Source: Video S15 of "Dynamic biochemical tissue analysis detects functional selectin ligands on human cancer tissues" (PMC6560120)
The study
The authors developed dynamic biochemical tissue analysis (DBTA), in which polystyrene microspheres (mean diameter 10 µm) coated with a selectin or antibody are perfused over sections of human tissue in a parallel plate flow chamber, to test for selectin ligands under controlled wall shear stress.

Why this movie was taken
It belongs to a comparison of several cancer types. The tissue is a deparaffinised section of formalin-fixed human lung papillary adenocarcinoma, treated before perfusion with sialidase (Vibrio cholerae neuraminidase, 60 min at 37 °C), which cleaves terminal sialic acids. The probes carry human P-selectin and appear as black circles; no fluorescent marker is described for this movie. For this experiment the paper gives 0.50 dyne/cm² and 500,000 probes/mL. Single panel, inverted microscope. Videos for quantification were captured at 10 frames per second; the playback rate, scale and flow direction are not stated. Video S14 is the companion movie of this cancer type without sialidase.

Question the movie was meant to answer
How do P-selectin-coated probes behave on this tissue under flow after sialidase treatment, and how many, if any, adhere?

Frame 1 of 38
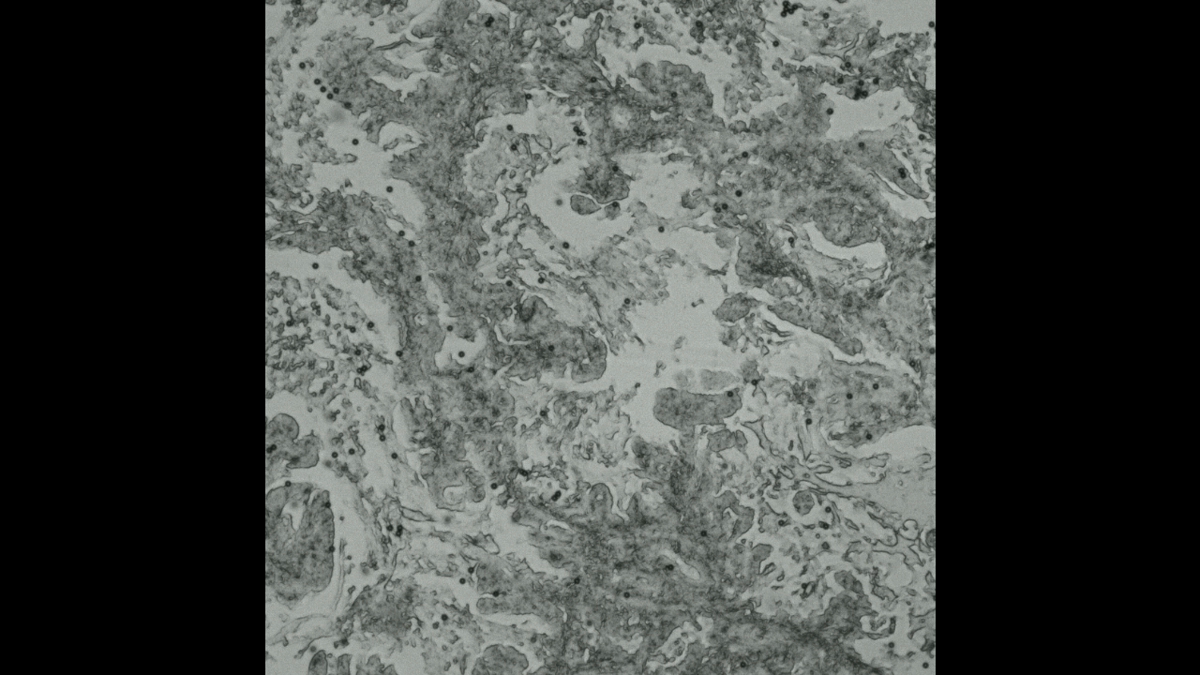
The tissue is a fixed, dead section of lung papillary adenocarcinoma, so its cells cannot respond; what remains is their preserved surface and matrix chemistry. Dense, sharply bordered masses, probably tumour epithelium, form papilla-like lobes and islands around open spaces. The looser, fibrous areas with scattered small cells are probably stroma with leukocytes, though without a stain this rests on texture alone.

In the body, P-selectin on activated platelets and endothelium captures flowing leukocytes, and tumour cells can present ligands to it too. Its fast, force-sensitive bonds typically recognise sialylated, fucosylated glycans such as sialyl Lewis x on mucin-like proteins, often aided by tyrosine sulfate. Here the geometry is inverted: P-selectin rides on the beads and the tissue supplies any ligand. Sialidase should have removed terminal sialic acids, so binding that depends on them should fall, whereas P-selectin could still engage sulfated glycans or sialic acids the enzyme missed.

Perfusion has already delivered many probes, lying singly and in small clusters over both epithelium and stroma. Several sit over tissue-free gaps, where no tissue ligand can hold them, and a few are blurred, probably at another height in the stream. Proximity is therefore not adhesion; only later frames can separate travelling, rolling and arrested probes.

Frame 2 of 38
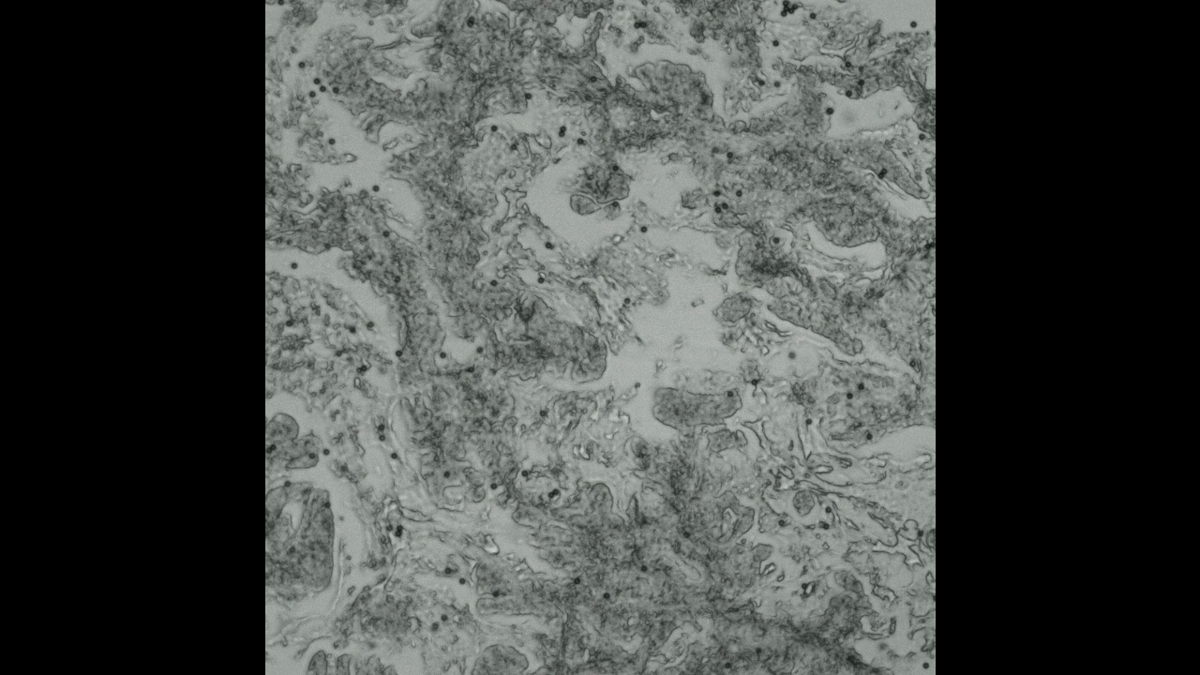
The flow now splits the probes into two groups. Many slide the same way, toward the left edge of the field, by roughly two to three bead diameters, and they cover similar distances over epithelium, stroma and bare gaps. That shared pace suggests fluid carrying them close to the surface rather than selectin bonds slowing them. Blurred probes change place between frames, probably because higher streamlines carry them faster.

Others hold their positions while neighbours pass: several singles and small groups in the stroma, and some on or beside the dense epithelium. In one cluster, part moves on while a nearby probe stays. This makes arrest on the tissue plausible, perhaps through P-selectin engaging sulfated or enzyme-resistant sialylated ligands, though nonspecific sticking or trapping on rough matrix would look the same. One interval cannot tell firm arrest from a brief pause or very slow rolling. The tissue's altered texture is a focus shift, not a change in the tissue.

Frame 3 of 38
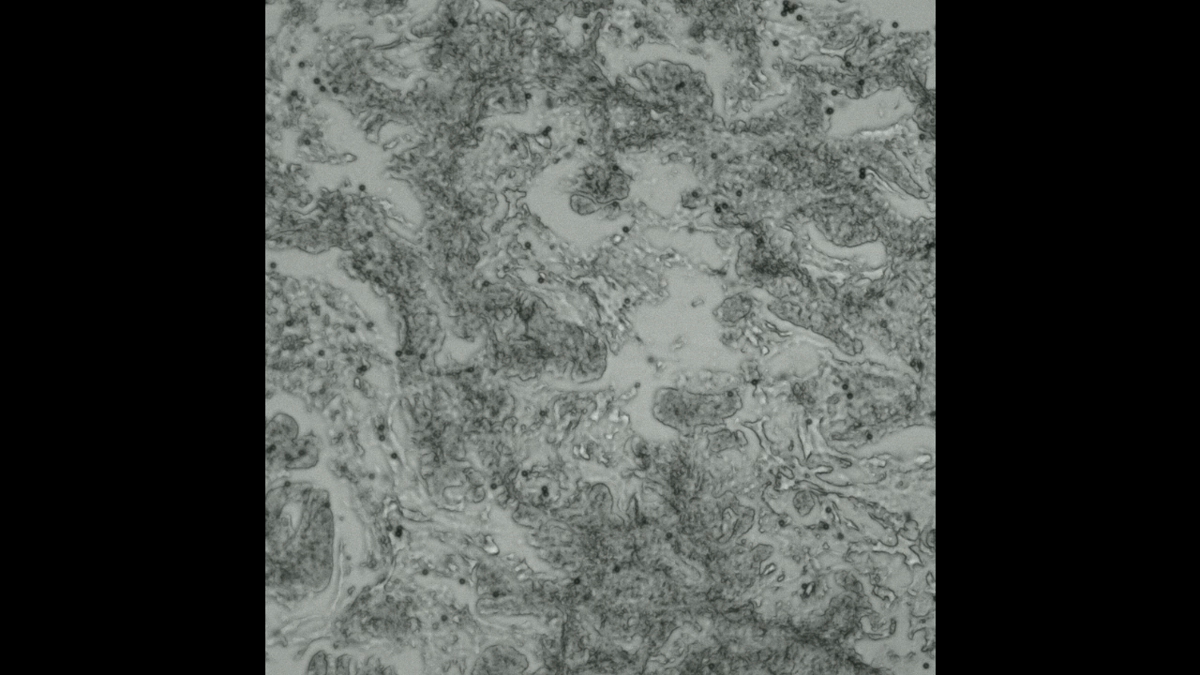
The same two populations persist, and a second interval makes holding more convincing. In a group of four probes at the edge of dense epithelium, one slides downstream while three keep their exact places; in the lower epithelium one of two neighbouring probes likewise moves on. Since neighbours feel similar shear, the tissue must be restraining the stationary ones, whether through P-selectin bonds to sulfated or residual sialylated ligands, or through nonspecific contact. Many stromal probes also hold.

The travelling probes again advance about two to three diameters at a similar pace over tissue and gaps. If frames are 0.1 s apart, that is near the speed expected for a free bead close to the surface at this shear, so selectin drag need not be invoked. Two travelling doublets swing round as they go, as shear would tumble them. A stromal pair advances only about half as far, possibly slowed by brief bonds or rough matrix.

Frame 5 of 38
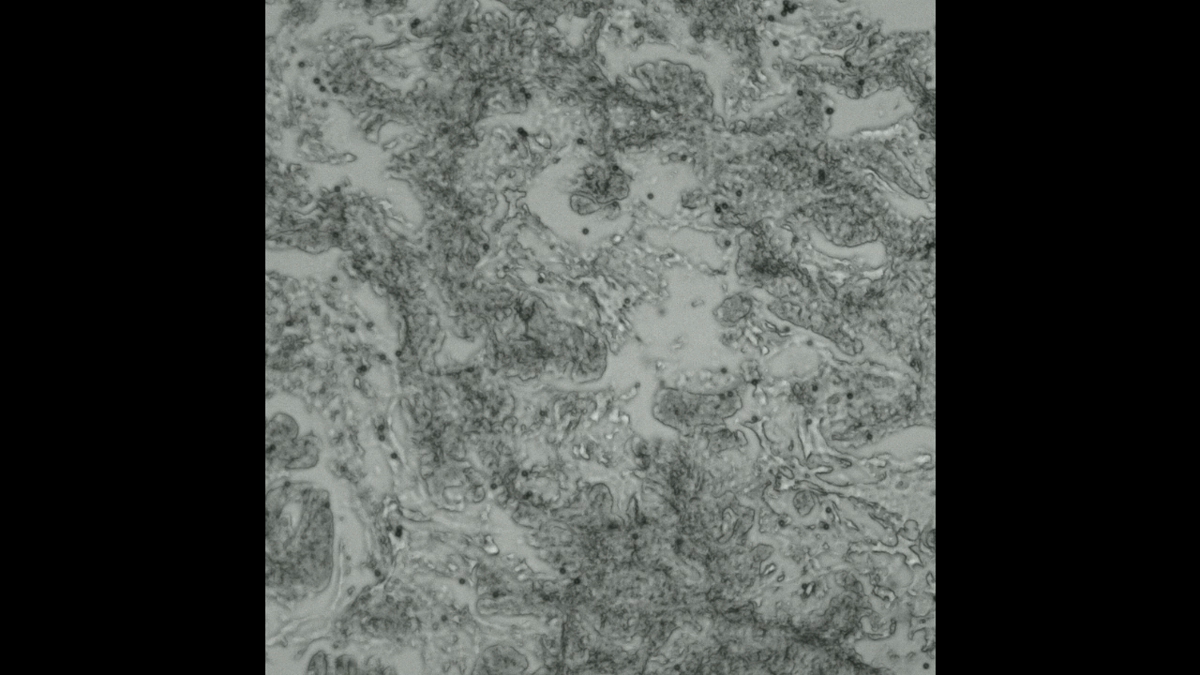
The tissue still restrains a subset of probes while flow carries others past them, so the holds now outlast a brief pause. The trio beside the dense epithelium has not shifted, although its former neighbour has travelled into the open gap. In the lower epithelium, a moving probe passes right by a stationary one without being caught or dislodging it. This selective, persistent grip would fit multiple P-selectin bonds to enzyme-resistant or sulfated ligands, but nonspecific attachment remains equally possible.

The travellers are less uniform than I said earlier: single probes cover about two to nearly four diameters per frame. Yet speed does not follow tissue type; one of the fastest crosses dense epithelium, so height above the uneven section probably contributes. Two doublets advance more slowly, perhaps from intermittent bonds or contact with rough matrix. None of the travelling probes that can be followed clearly arrests, so new capture looks infrequent over this short interval.

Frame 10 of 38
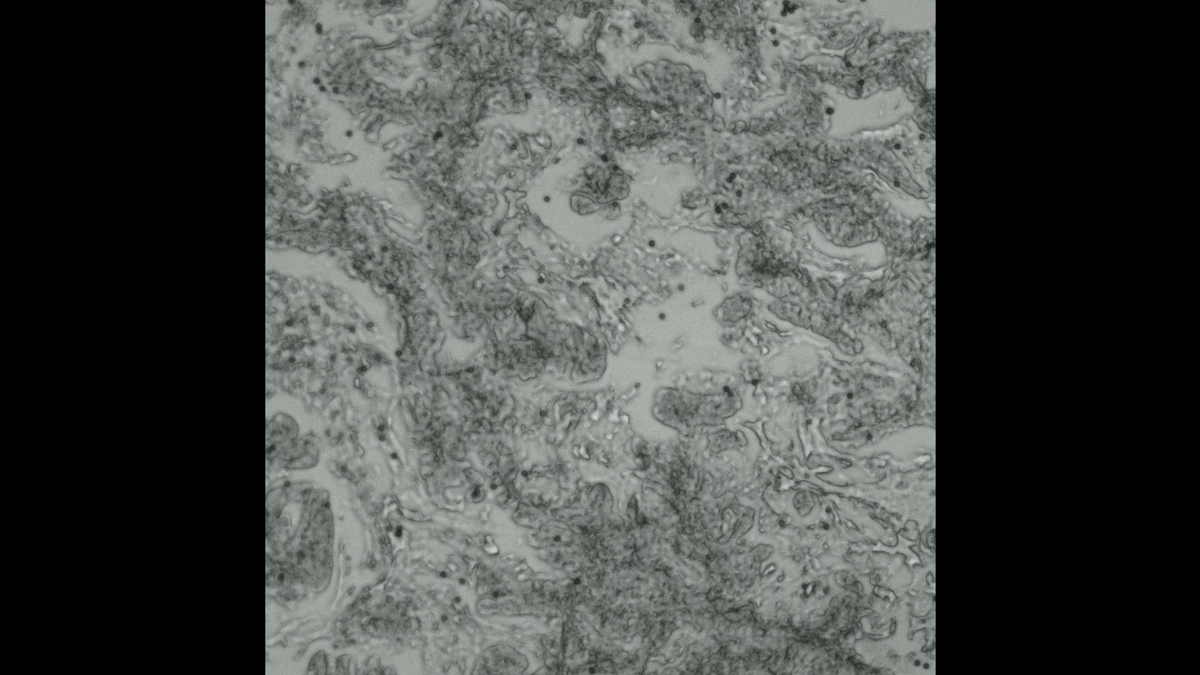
The tissue still offers grip at only a few fixed sites, and probes passing close to those sites are not caught. A doublet crosses the dense epithelium at about two diameters per frame, slowly turning, and passes just beside the held trio without slowing. A single probe travels over the tissue island in the open space and emerges on the other side at nearly the pace it arrived.

The slow stromal doublet behaves differently. It creeps over the fibrous stroma, turning over, at roughly one diameter per frame until about frame 8. It then moves off at about two and a half diameters per frame, the pace of ordinary travellers, and passes a held probe without disturbing it. Release from a brake of intermittent P-selectin bonds would look like this, and so would rolling clear of rough matrix; this is the clearest transient slowing so far, and it ends without arrest.

The held probes in stroma and epithelium mostly keep their exact places. At this shear I estimate roughly 40 pN of drag on each, and single P-selectin bonds elsewhere usually fail within about a second under such load. Several bonds, or nonspecific attachment, could sustain the hold. I see no clear new arrest or release.

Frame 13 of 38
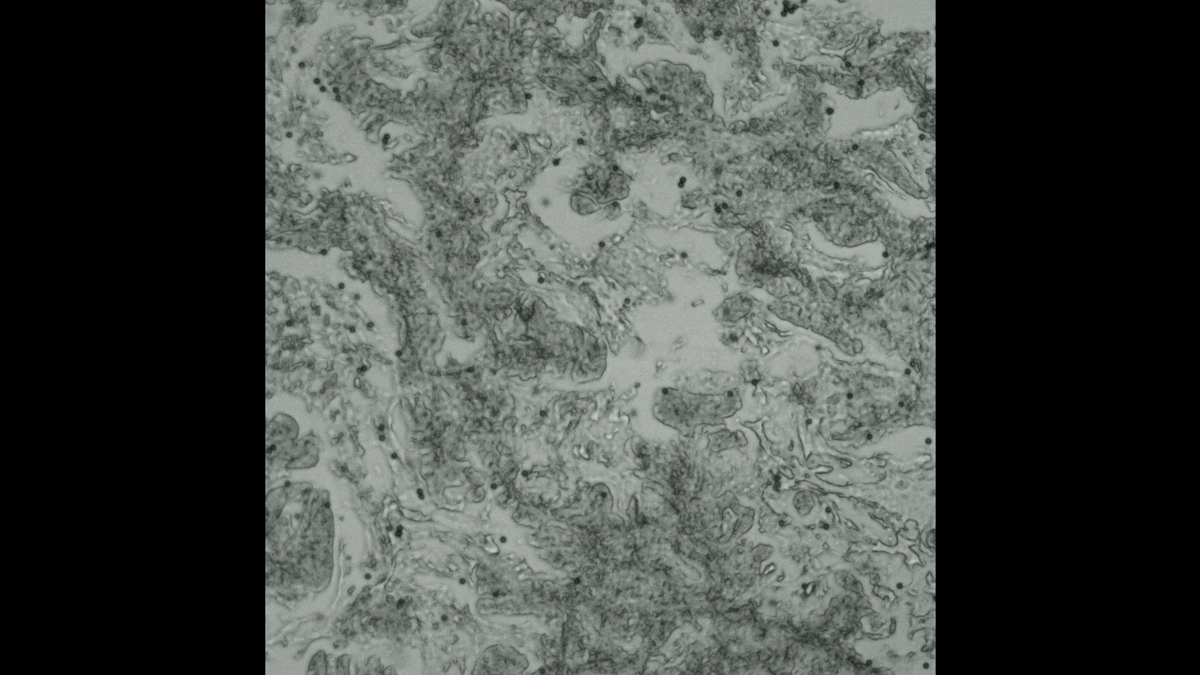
The tissue keeps its subset of probes while the others remain governed by flow, with no clear capture or release. The doublet passing the held trio is a useful test: it leaves the epithelium for tissue-free space, turning as it goes, yet does not speed up. If P-selectin bonds had been braking it, losing the tissue should have freed it. It therefore probably made few or no load-bearing contacts, though uneven surface height could mask a small effect.

Two singles crossing the same epithelium side by side advance unequally, one covering about 1.4 times the other's distance, with no pause in either. This again fits different heights better than different ligand content.

At least a dozen probes, including the trio and a stromal pair, keep their places. Their holds look like firm arrest rather than rolling, but only a blocking control or uncoated probe could show whether P-selectin is responsible.

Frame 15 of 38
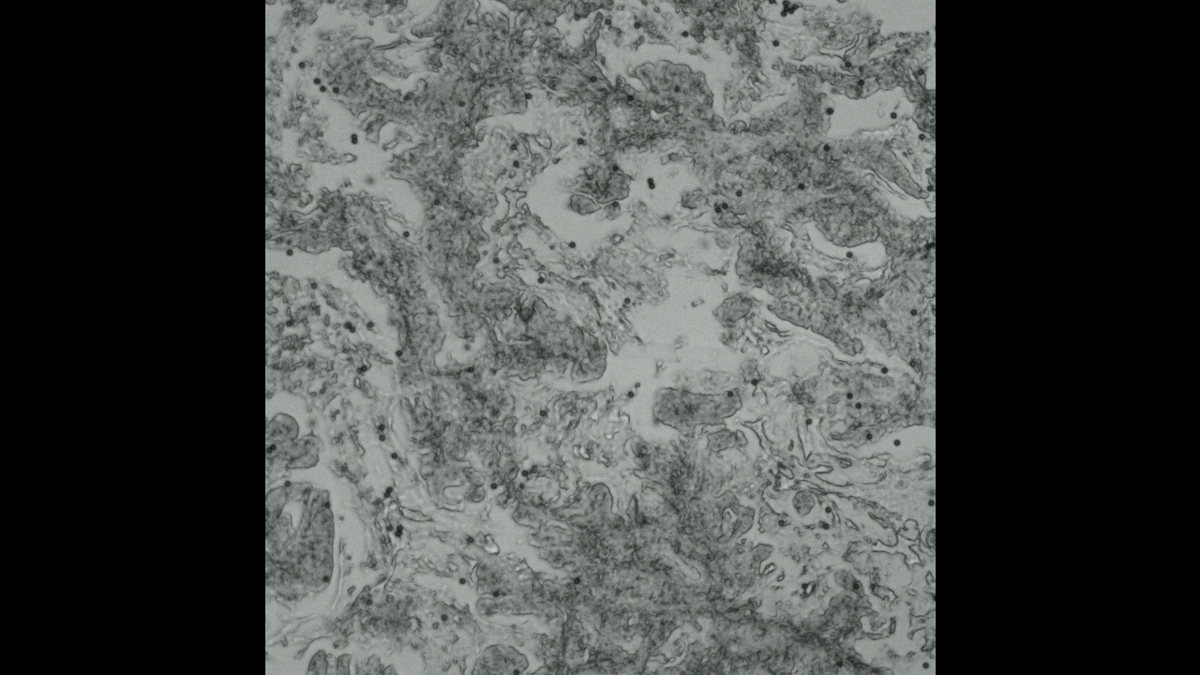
The tissue still catches nothing clearly new, and this interval adds the converse of the doublet test. A single probe leaves the open space and runs onto the neighbouring stroma, covering about two and a half diameters in each of the two frame steps. It passes close to a held probe without slowing. Fresh contact with P-selectin ligand should cause a pause or a slower step, so it probably formed no load-bearing bonds, or rode too high to touch.

On the small dense epithelial island in the gap, one probe stays fixed while another slides off the downstream end at a steady pace of roughly two diameters per frame. Any grip therefore differs even within one piece of tissue, through patchy residual or sulfated ligand, probe height, or nonspecific sticking. The trio also keeps its place. Low capture is what sialidase should produce, but only comparison with the untreated section could attribute it to lost sialic acid.

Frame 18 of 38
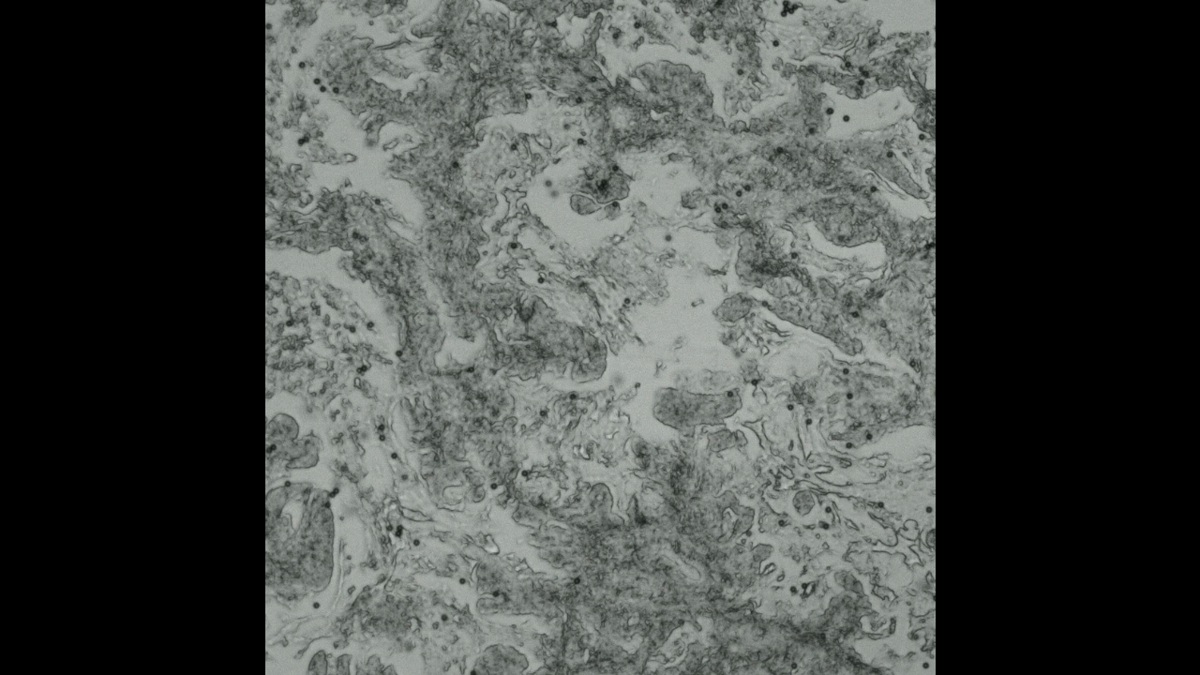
The tissue still fails to catch probes that meet it, and the doublet that earlier left the epithelium now completes its own test. It crosses the gap and runs onto the dense island at about two to two and a half diameters per frame, passing near the island's held probe without slowing. Losing tissue did not speed it up and regaining tissue has not braked it, so load-bearing P-selectin bonds seem unlikely, unless it rides above the surface.

In the epithelium-rich tissue farther upstream, a probe beside a held neighbour slides away at more than three diameters per frame while the neighbour stays put. Another leaves a slit-like space for stroma at a nearly constant pace. The held trio keeps its place too, and a free single has just arrived beside one member. Its last step is only slightly shorter, within normal variation, so this is contact or near contact, not yet capture. Sparse ligand after sialidase would fit, but cannot be separated from weak nonspecific sticking.

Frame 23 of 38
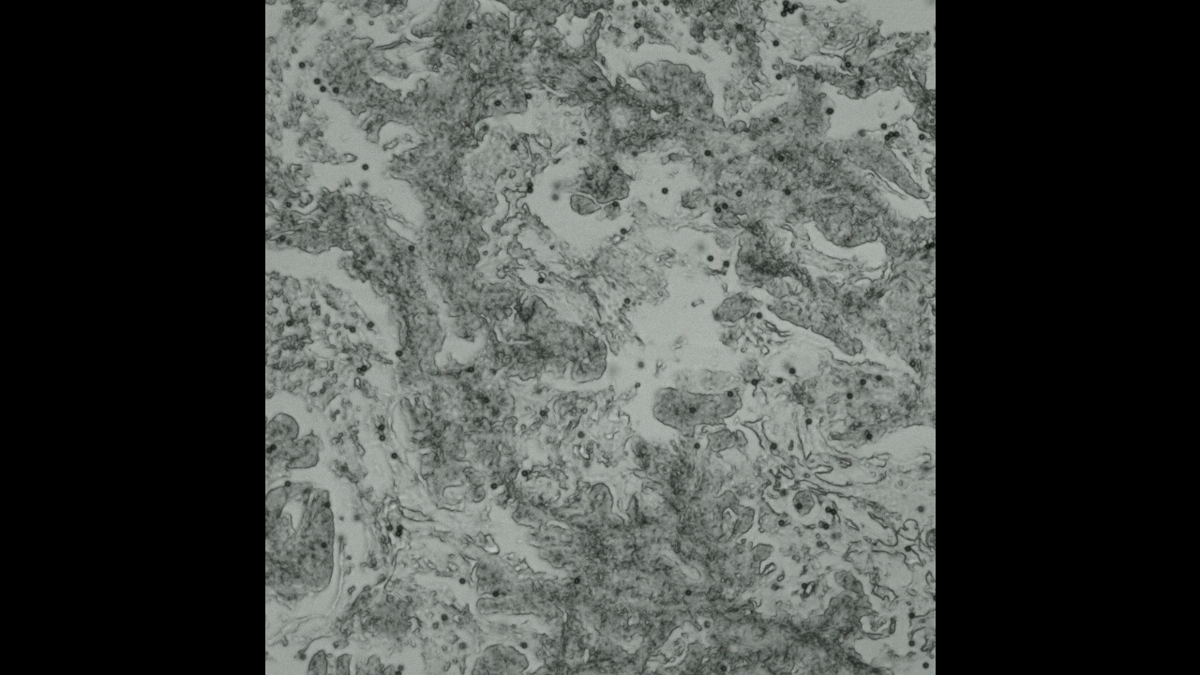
The tissue again fails to capture a probe that came within reach of a held one. The single beside the trio slipped past within one step, and the trio stayed put, so that encounter was a near miss or produced no lasting bond. The single then went from about two to roughly two and a half diameters per frame as it left the epithelium for the gap. That gain need not mean lost P-selectin contacts, because travellers across the whole field quicken together by about a tenth in the same steps; a pulse in the flow explains most of it.

The doublet crossed the small island and left it at nearly constant pace, against meaningful braking there. On the larger island, a single passed close below a held probe at about three diameters per frame.

One held probe sits at the downstream margin of a gap, where lodging against tissue or sticking to bare substrate is as plausible as a ligand bond. Not every stationary probe should therefore be counted as P-selectin adhesion. I see no clear new arrest.

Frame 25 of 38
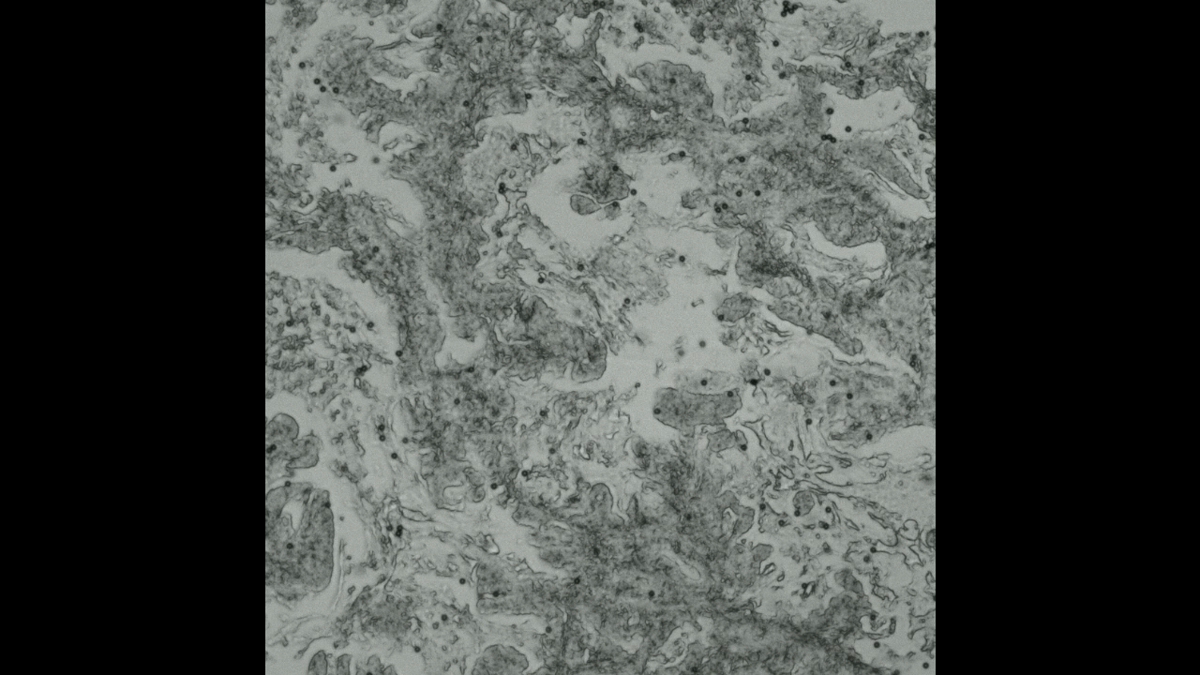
The tissue keeps its held probes and still captures nothing new, while a triplet shows how freely the rest are moving. The chain of three crosses the gap to the epithelial margin at about four diameters per frame, reorienting as it goes, and overtakes a single moving at little more than two. More beads means more chances to form P-selectin bonds, so being slowed by ligand would predict the opposite. Its faster travel probably reflects its reaching higher into the stream. It also passes a held probe at the gap edge without either being affected.

Two singles that began side by side in the central gap widen the spread. One keeps to about two diameters per frame, while the other covers roughly five times that distance each step and runs onto stroma at the same rate. That fast probe is probably above the reach of ligand despite being fairly sharp, so focus alone cannot identify tissue contact, and my earlier two-to-four-diameter range was too narrow.

The trio again holds as another single slides toward it; that encounter is unresolved.

